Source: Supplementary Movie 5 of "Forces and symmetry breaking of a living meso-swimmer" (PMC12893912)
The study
The authors hold living Artemia larvae by suction on a thin glass micropipette whose deflection measures swimming force, and film tethered and free animals of different sizes to relate limb motion to force. At the stages studied, the secondary antennae are the propelling limbs.

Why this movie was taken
It is the free-swimming example, with no pipette, to compare with tethered animals. One untreated Artemia swims in brine in a petri dish, away from the bottom, filmed by high-speed camera (700-1000 frames per second for such experiments). It is a single greyscale view. The coloured dots are not fluorescence: they are positions placed by the tracking software DeepLabCut on 8 body points, namely the head, the tail, and the "shoulder", "elbow" and tip of each antenna. The text does not state which colour is which point. The printed clock runs from 0.00 to 0.17 s. Scale bar 500 µm. Animal age and length are not stated.

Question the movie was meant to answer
How do the body and antennae of a freely swimming Artemia move over time?

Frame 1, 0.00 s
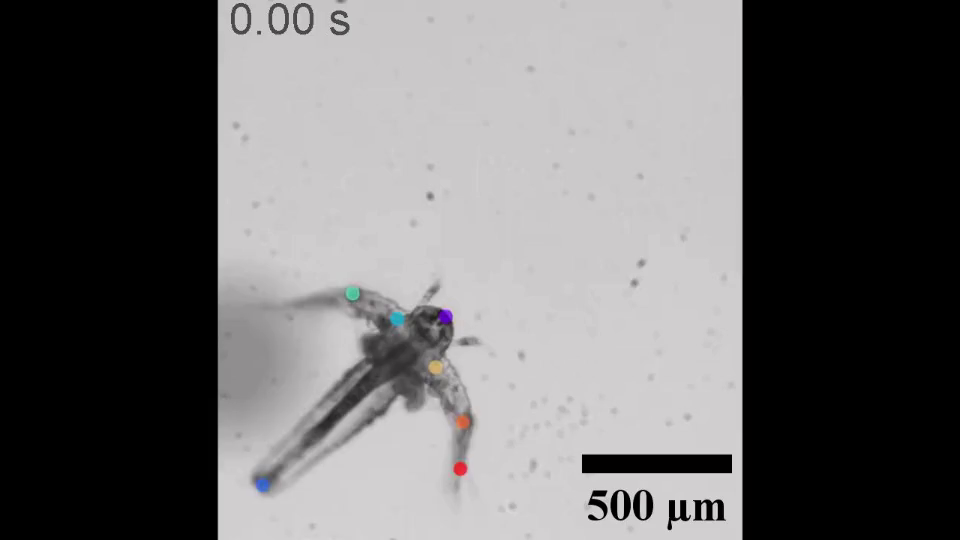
The animal is an Artemia larva that rows with its secondary antennae, the large jointed limbs attached just behind the head. In such larvae, striated muscles swing both antennae back in a power stroke with the setae fanned out, then return them folded to cut drag. At this size viscosity and inertia both matter, so thrust depends on this difference between strokes and little coasting is expected. With no pipette holding it, the body can surge and recoil with each stroke, and the tracked head, tail and antennal joints will show how limb motion becomes travel.

The larva is about 0.8 mm from head to tail and has a long trunk, so it is probably a metanauplius, past the newly hatched stage. The dark strip along its translucent trunk is the gut, and the paired lobes behind the antennae are probably the mandibles. The short first antennae, mainly sensory, project ahead of the head.

Both secondary antennae are bent at the elbow with their outer segments angled outward and toward the tail, in nearly mirror-image poses, which suggests the two sides beat together. This fits a late power stroke or the start of recovery; one frame cannot give direction. One antennal tip carries no marker, so its position is untracked here.

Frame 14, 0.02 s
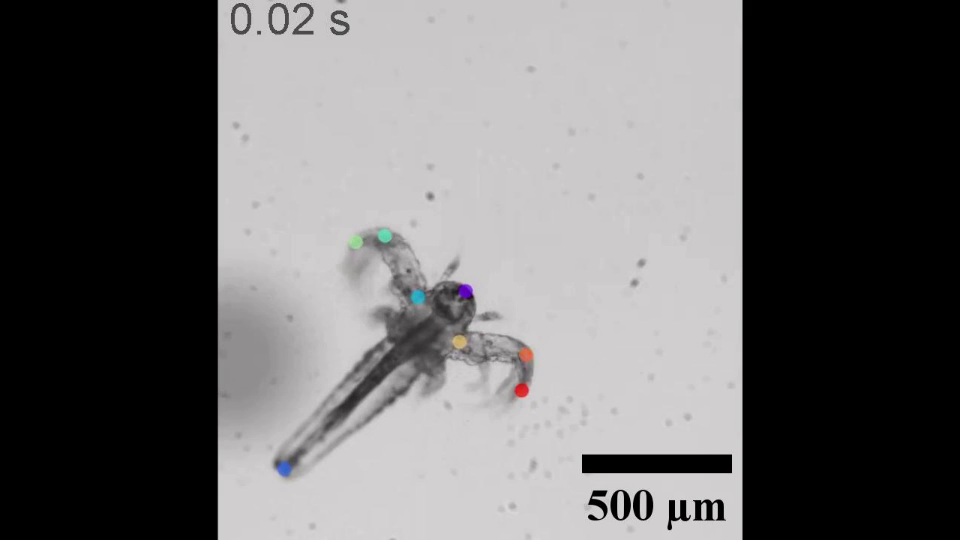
The larva finishes a power stroke and starts recovery, so the first pose was late power stroke. At first both antennae still sweep toward the tail and the body surges forward about 120-130 µm, fastest at the start, then slowing as the sweep ends. Near 0.01 s the basal segments reverse and swing forward together, passing straight sideways just before 0.02 s and then angling headward. The outer segments lag, sharply bent at the elbow, with the setae trailing tailward. This trailing probably comes from passive drag on the setae and flexible joints as well as muscle, and it reduces the backward push on the animal.

That push is not zero: head and tail both slip back roughly 25 µm once the antennae swing forward, leaving a net gain of about 100 µm. The forward surge dies within several milliseconds, which supports little coasting, although reverse drag from the returning limbs also brakes it. The heading swings only 2-3°, as expected from nearly matched left and right strokes.

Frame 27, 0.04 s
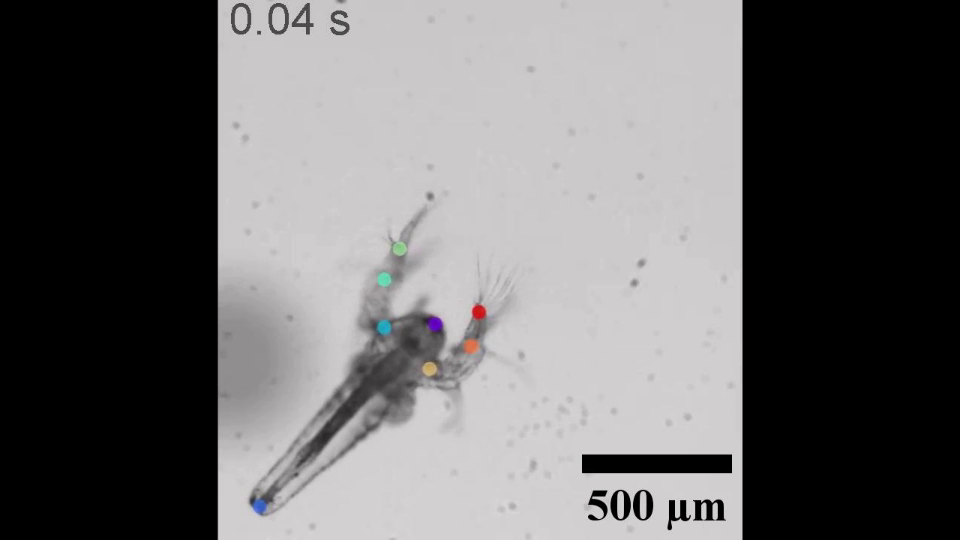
The larva completes its recovery stroke, turns its antennae around ahead of the head and just begins the next power stroke, paying for the recovery with a large backward slip. The basal segments keep swinging headward, then the lagging outer segments flick forward as the elbows open, until both antennae reach ahead of the head with their setae pointing forward. Head and tail retreat about 160 µm, mostly while the limbs swing. Folding therefore lowers recovery drag without making it small, and the unfolding outer segments probably add to the backward push.

Once the antennae slow near their forward limit, the retreat stops within a few milliseconds, again showing little coasting. The basal segments then start outward again and the body regains about 25 µm. The larva now lies some 25-45 µm behind its first position, but that count began partway through a power stroke, so it does not measure net travel per beat.

The setae of one antenna are already splayed at the tip, possibly ready to catch water. The body tilts 5-6° and then swings most of the way back, suggesting slightly unequal limb forces or a small roll.

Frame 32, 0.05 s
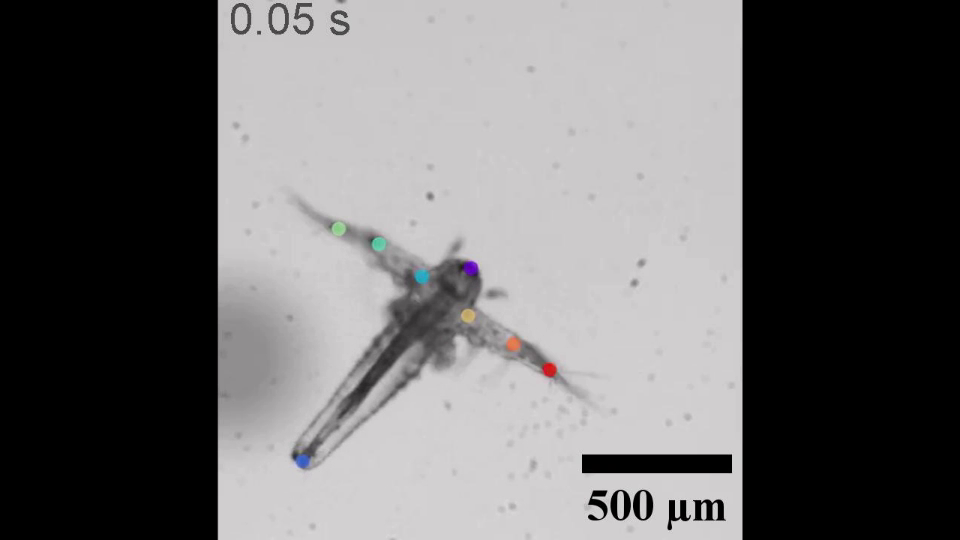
The larva sweeps into a new power stroke and surges headward, more than repaying its recovery slip. Muscles at the antennal bases probably drive the sweep: both antennae swing from ahead of the head to roughly perpendicular to the trunk, while the elbows straighten into long oars. This contrasts with the sharply bent limbs of early recovery.

Head and tail advance about 200 µm within roughly 8 ms, against about 180 µm lost earlier. The surge gains speed throughout, reaching about 50 mm/s in the last couple of milliseconds, as the limbs move out sideways, where their push points most directly along the body. An average speed near 24 mm/s implies a Reynolds number of order ten, so inertia matters alongside viscosity.

The splayed setae now appear as narrow bundles. The fan has either closed or, more consistent with strong thrust, turned edge-on to the camera and broadside to the sweep; this view cannot separate them. One antenna is slightly ahead of the other, and the heading turns only 3-4°.

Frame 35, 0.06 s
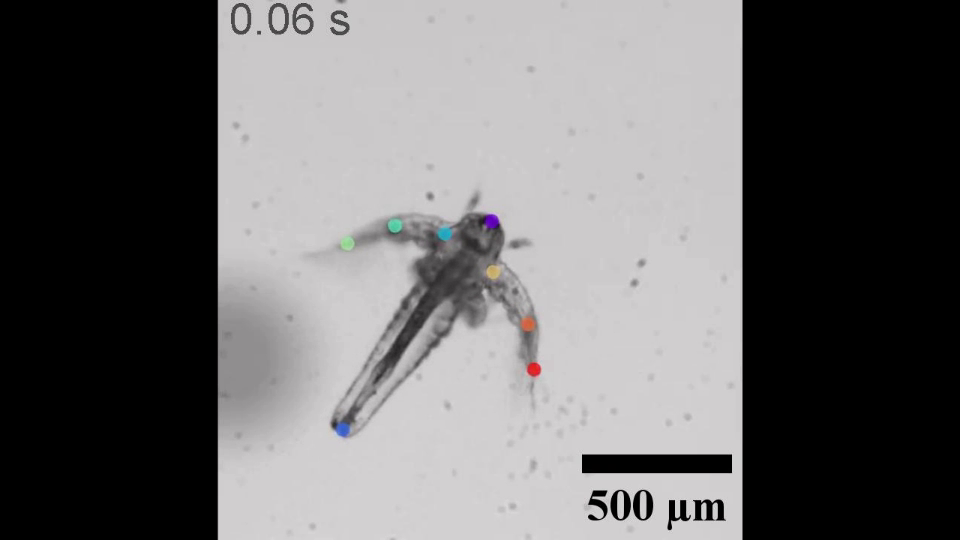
The larva drives through the middle of its power stroke just past its fastest point: the body moves headward about 165 µm in roughly 5 ms, the highest average speed so far. It holds near 40 mm/s, already below the preceding peak, then falls by almost half at the end, while both antennae are still sweeping. The stroke has now carried it nearly 0.4 mm, far more than the recovery cost.

The basal segments swing tailward about 20-30° relative to the trunk, but the outer segments swing further, bending the elbows tailward. Drag alone would bend them headward, so muscles acting across the joints probably pull the outer segments through, unlike the trailing fold of recovery. As the limbs angle back, more of their push points inward, which may explain the slowing.

The trunk turns about 5°. The antenna that started further forward sweeps through the wider arc, and the head turns away from it. Unequal thrust is the likely cause, although a slight roll could contribute.

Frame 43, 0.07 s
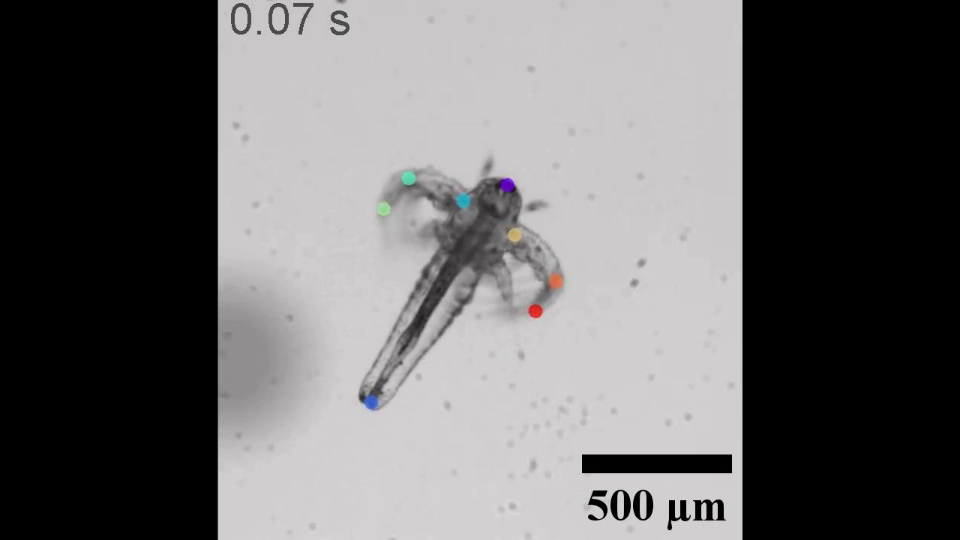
The larva ends its power stroke and begins the next recovery, gaining a last 130 µm or so headward. Most of this comes early, while the outer segments sweep on until they lie almost parallel to the trunk. The elbows bend from about 30° to 75° as the basal segments reach their tailward limit.

Both basal segments then reverse almost together and swing headward, while the outer segments stay folded with setae trailing tailward and inward. The body still creeps about 30 µm headward over several milliseconds before nearly stopping, probably a brief inertial glide plus push from the lagging outer segments.

Basal reversal near 0.01 s and again near 0.065 s makes one beat about 55 ms, or roughly 18 per second. Power gains near 510 µm against 180 µm of slip leave about 330 µm net.

One presumed mandible extends from a rounded lobe into a pointed, tailward limb as the stroke ends, suggesting it moves with the antennae, probably for feeding more than thrust.

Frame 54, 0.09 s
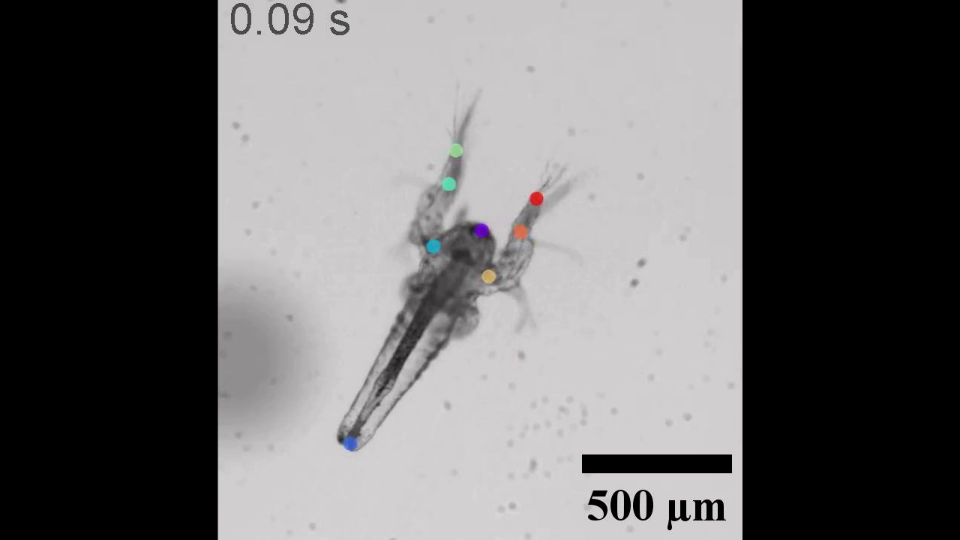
The larva carries out the main swing of its recovery stroke and again pays with backward slip: head and tail retreat about 155-175 µm. This is close to the previous recovery's total of about 180 µm, so the cost repeats between beats.

The basal segments lead while the elbows stay bent at 70-90° and the setae trail, and the body barely moves at first. The elbows then open within about 10 ms, flicking the outer segments headward, and slip rises to roughly 17 mm/s. The slip is fastest late, when the elbows are opening faster than the bases are swinging, which strengthens the view that unfolding produces much of the backward push. By the end the antennae are nearly straight ahead of the head, but retreat has not yet stopped.

The heading swings only 2-3° and returns, so left and right recovery forces nearly balance. The presumed mandible retracts into a rounded lobe as the antennae swing forward, supporting a shared rhythm. A thin forked process still trails from one antennal base, probably an inner branch or feeding setae.

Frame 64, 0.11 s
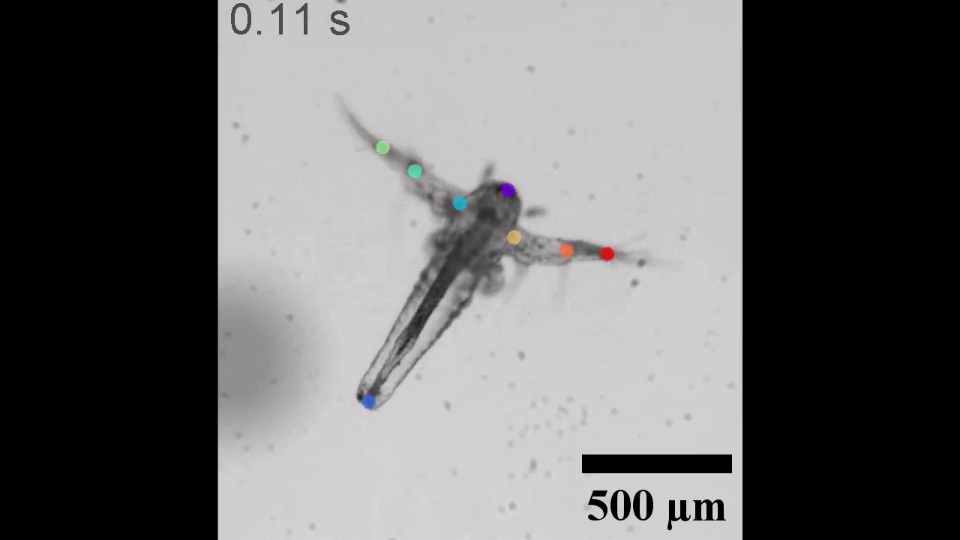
The larva finishes recovery, pauses at the forward turnaround and launches its next power stroke. The last backward slip is only about 10 µm, bringing this recovery to roughly the 180 µm of the one before. The outer segments fold slightly inward past the head, and for a few milliseconds limbs and body are nearly still, again showing little coasting.

Both antennae then sweep outward together, probably pulled by muscles at their bases, and the elbows straighten into oars. Head and tail advance about 160 µm, about two thirds of it late, as the limbs approach perpendicular to the trunk. This slow-then-fast surge repeats the previous beat, and its onset supports a period of about 55 ms.

Individual setae splay at one tip during the pause, then narrow into a bundle. On the other antenna they curve headward, against the sweep, as expected if water load bends them. That antenna is some 15-25° ahead, yet the trunk turns only about 2°, so the stroke remains nearly balanced.

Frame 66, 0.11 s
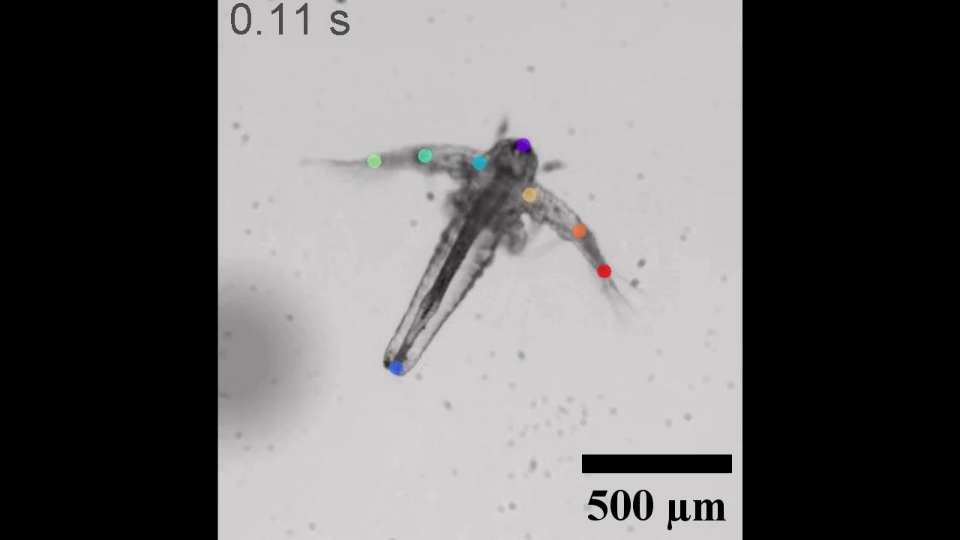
The larva drives through the fast middle of its second complete power stroke. The body surges another 150 µm or so headward within a few milliseconds, at about 45 mm/s on average and near 50 mm/s in the later part, close to the previous beat's peak. The stroke has now gained roughly 310 µm, already well above the 180 µm recovery cost.

Both basal segments swing tailward about 25°, but the outer segments go further, roughly 40° on the leading antenna and nearly 60° on the lagging one. Both elbows therefore bend tailward, the leading one first. This repeats the earlier pattern and strengthens the idea that muscles actively pull the outer segments through against the water. The headward curve of the leading antenna's setae lessens.

The trunk turns about 4°, away from the lagging antenna, which started further headward and sweeps wider. The same bias in two beats suggests a small, persistent difference in stroke arc between the sides, though a roll remains possible. The presumed mandible stays a rounded lobe, as expected before stroke end.

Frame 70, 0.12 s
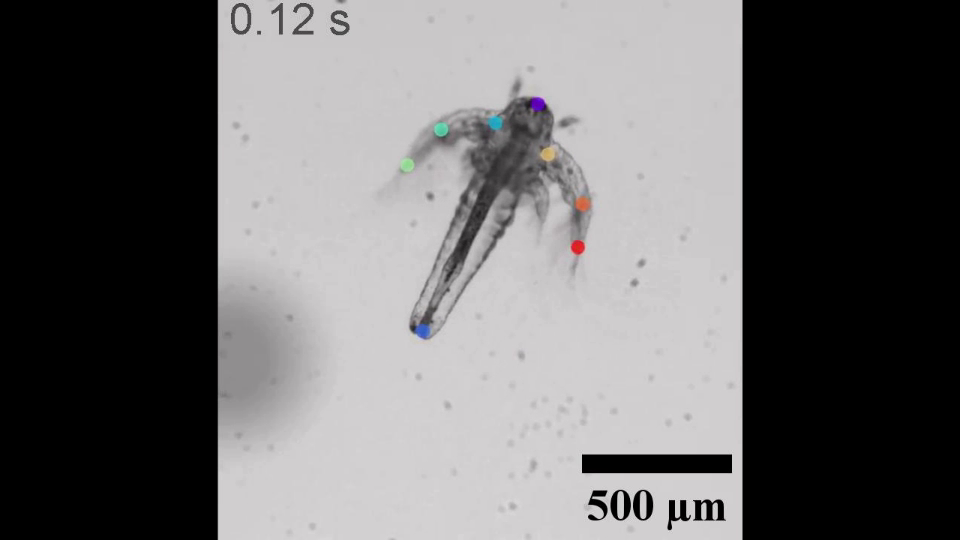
The larva enters the late part of its second complete power stroke, and thrust is fading. Head and tail gain another 150 µm or so headward, bringing this stroke to about 460 µm against roughly 510 µm last time, but the final step is only about half the earlier ones or less. The outer segments still sweep about 40° tailward relative to the trunk, so both elbows now bend about 40°. With the limbs angled back, more of their push probably points inward. The leading antenna's setae lose their outward curve, consistent with falling water load.

The trunk turns about 3° further in the same direction, away from the lagging antenna, whose basal segment sweeps about 20° against 10-15° on the leading side. The lagging limb nearly catches up, but the turn is not undone within the power stroke, as expected if its wider sweep pushes harder. Roll could contribute.

The presumed mandible again lengthens from a rounded lobe into a pointed, tailward limb, now clearly before antennal reversal. This repeat strengthens its link to the antennal rhythm.

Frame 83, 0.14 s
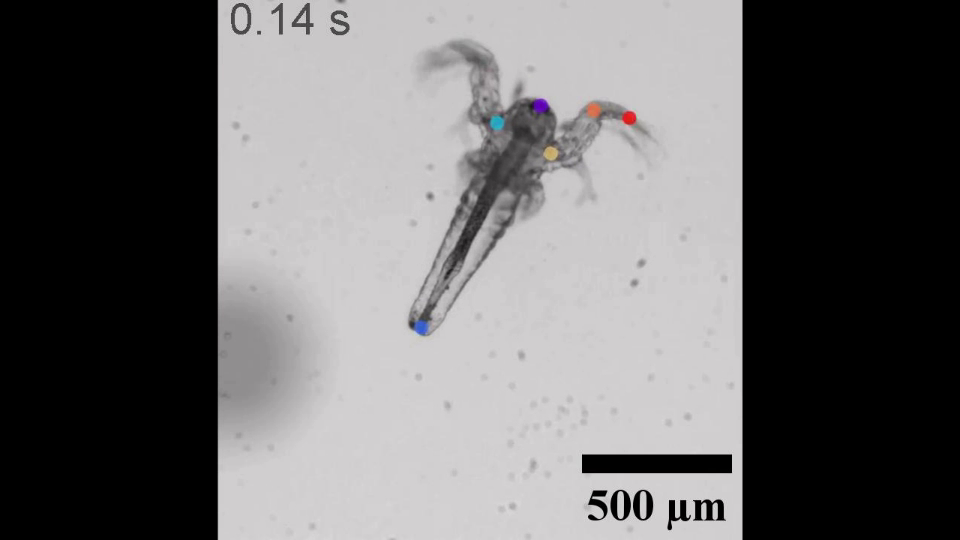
The larva ends its second complete power stroke and starts another recovery, with almost no net travel in this interval. The outer segments fold on tailward and inward, taking the elbows from about 40° to 80°. Head and tail gain a last 70 µm or so, bringing this stroke to about 530 µm, close to the previous 510 µm. Most of this comes while the basal segments are stopping and turning but the outer segments still sweep, and the surge is spent within several milliseconds, leaving little glide.

The body then slips back about 70 µm, accelerating as the limbs swing forward with setae trailing. Much of the usual 180 µm cost is still unpaid, and the elbows remain well bent. Basal reversal at roughly 0.115-0.12 s keeps the period near 55 ms.

The basal segments reverse nearly in mirror image, but one gets about 20-25° ahead, while the two elbows open almost together. The trunk turns about 3° toward the side of the faster limb, as expected if that limb pushes its side back harder, though roll could contribute. The presumed mandible stays extended past reversal, then retracts, so it lags the antennae slightly.

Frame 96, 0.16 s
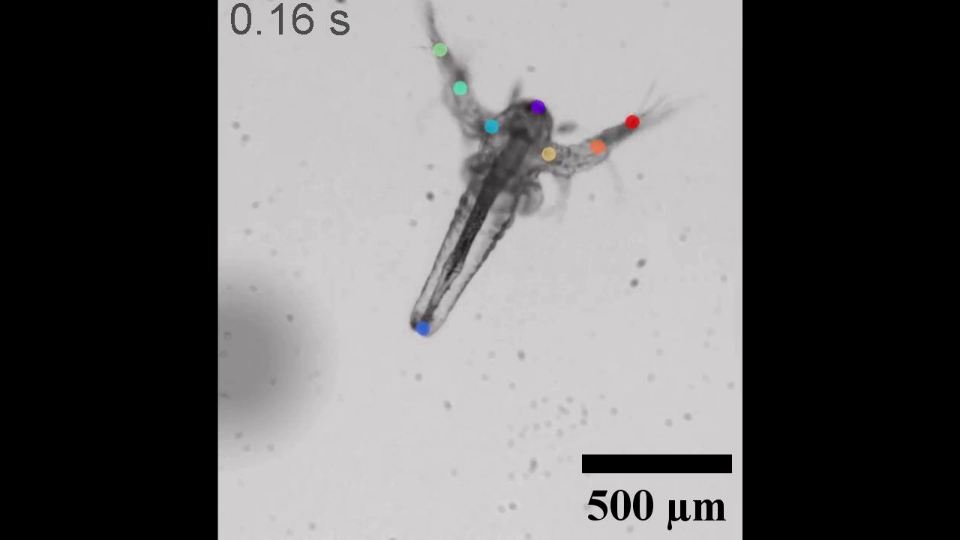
The larva completes its recovery, pauses at the forward turnaround and launches a third full power stroke. The elbows open and both outer segments flick headward while the body retreats another 85-105 µm, bringing this recovery's cost to about 150-175 µm, close to the earlier 180 µm. Slip fades as the limbs stop, and limbs and body then stay almost still for a few milliseconds.

Both antennae then start outward together, and the larva regains about 90 µm, roughly two thirds of it in the last few milliseconds, so the interval yields little net travel. The elbows still bend headward, as expected if muscles at the bases lead and water load holds the outer segments back.

The more headward antenna in recovery is again the one behind in the power stroke. A pure delay would put it behind in both, so this supports a headward-shifted, wider arc on that side, or roll. The heading swings only about 2° and returns. The presumed mandible remains a rounded lobe, keeping its rhythm.

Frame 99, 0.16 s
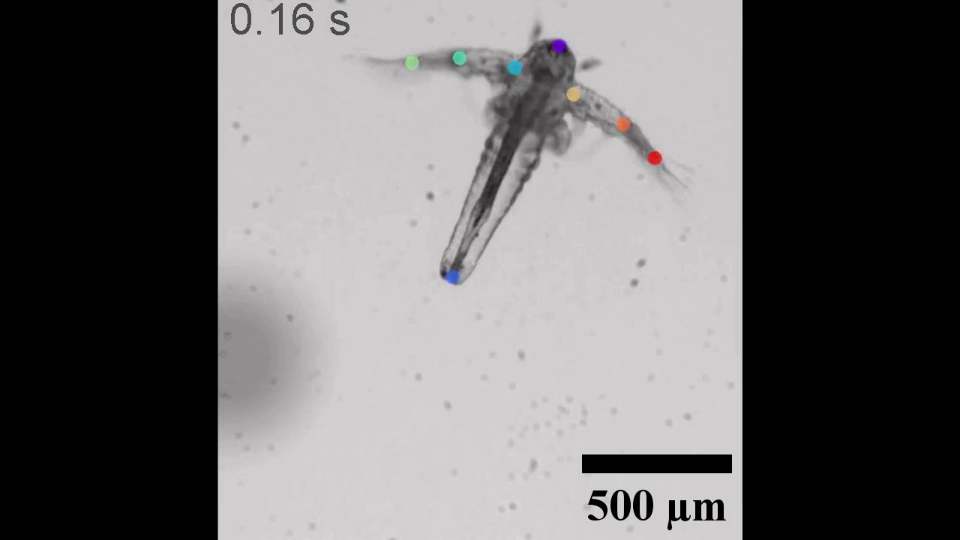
The larva is in the fast middle of its third full power stroke. Head and tail gain another 200-215 µm in roughly 5 ms, in nearly equal steps near 40 mm/s, so thrust probably roughly balances drag over this part of the sweep. The stroke has now gained about 300 µm, well past the 160-175 µm recovery cost and close to the previous stroke at the same pose.

Both basal segments swing about 40° to just past perpendicular to the trunk. The outer segments go further, about 65° on the leading antenna and 85° on the lagging one, so both elbows pass from a headward bend through straight to about 15° tailward. The leading elbow straightens slightly earlier. Its setae still curve a little headward, so water load probably persists while joint muscles pull the segment through.

The trunk turns 2-3°, again away from the wider-sweeping lagging antenna. This repeats the asymmetry over three beats but cannot exclude roll. The presumed mandible remains a rounded lobe.

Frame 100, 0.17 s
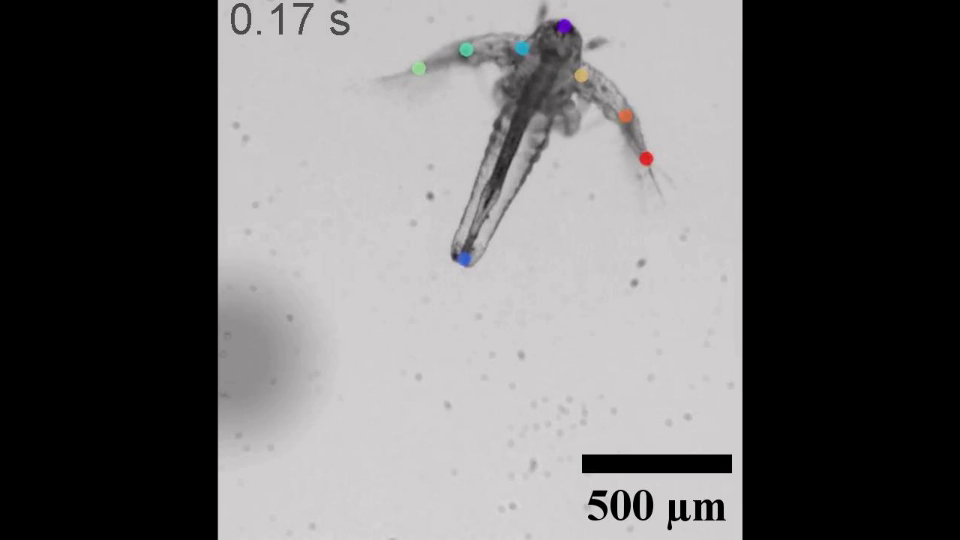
The larva is still driving through its third power stroke, past the perpendicular, with no sign of braking yet. Head and tail gain another 70 µm or so headward, about the size of each preceding fast step, which brings this stroke to roughly 370 µm.

The basal segments swing only about 10-12° tailward but the outer segments about 14-19°, so both elbows now bend about 20° tailward. This again suggests active pull across the joints. The lagging antenna sweeps slightly further and has nearly caught up. The trunk turns only about 1° away from it, in the same direction as before but too little to count alone. The presumed mandible stays a rounded lobe, as expected before late stroke.

The clip reaches its final clock time before this stroke ends, so its full gain is unseen. The two complete power strokes, less their recovery slips, give about 330-370 µm net per 55 ms beat, or about 6 mm/s on average against surges of 40-50 mm/s. Much of this rowing is therefore unsteady back-and-forth motion.

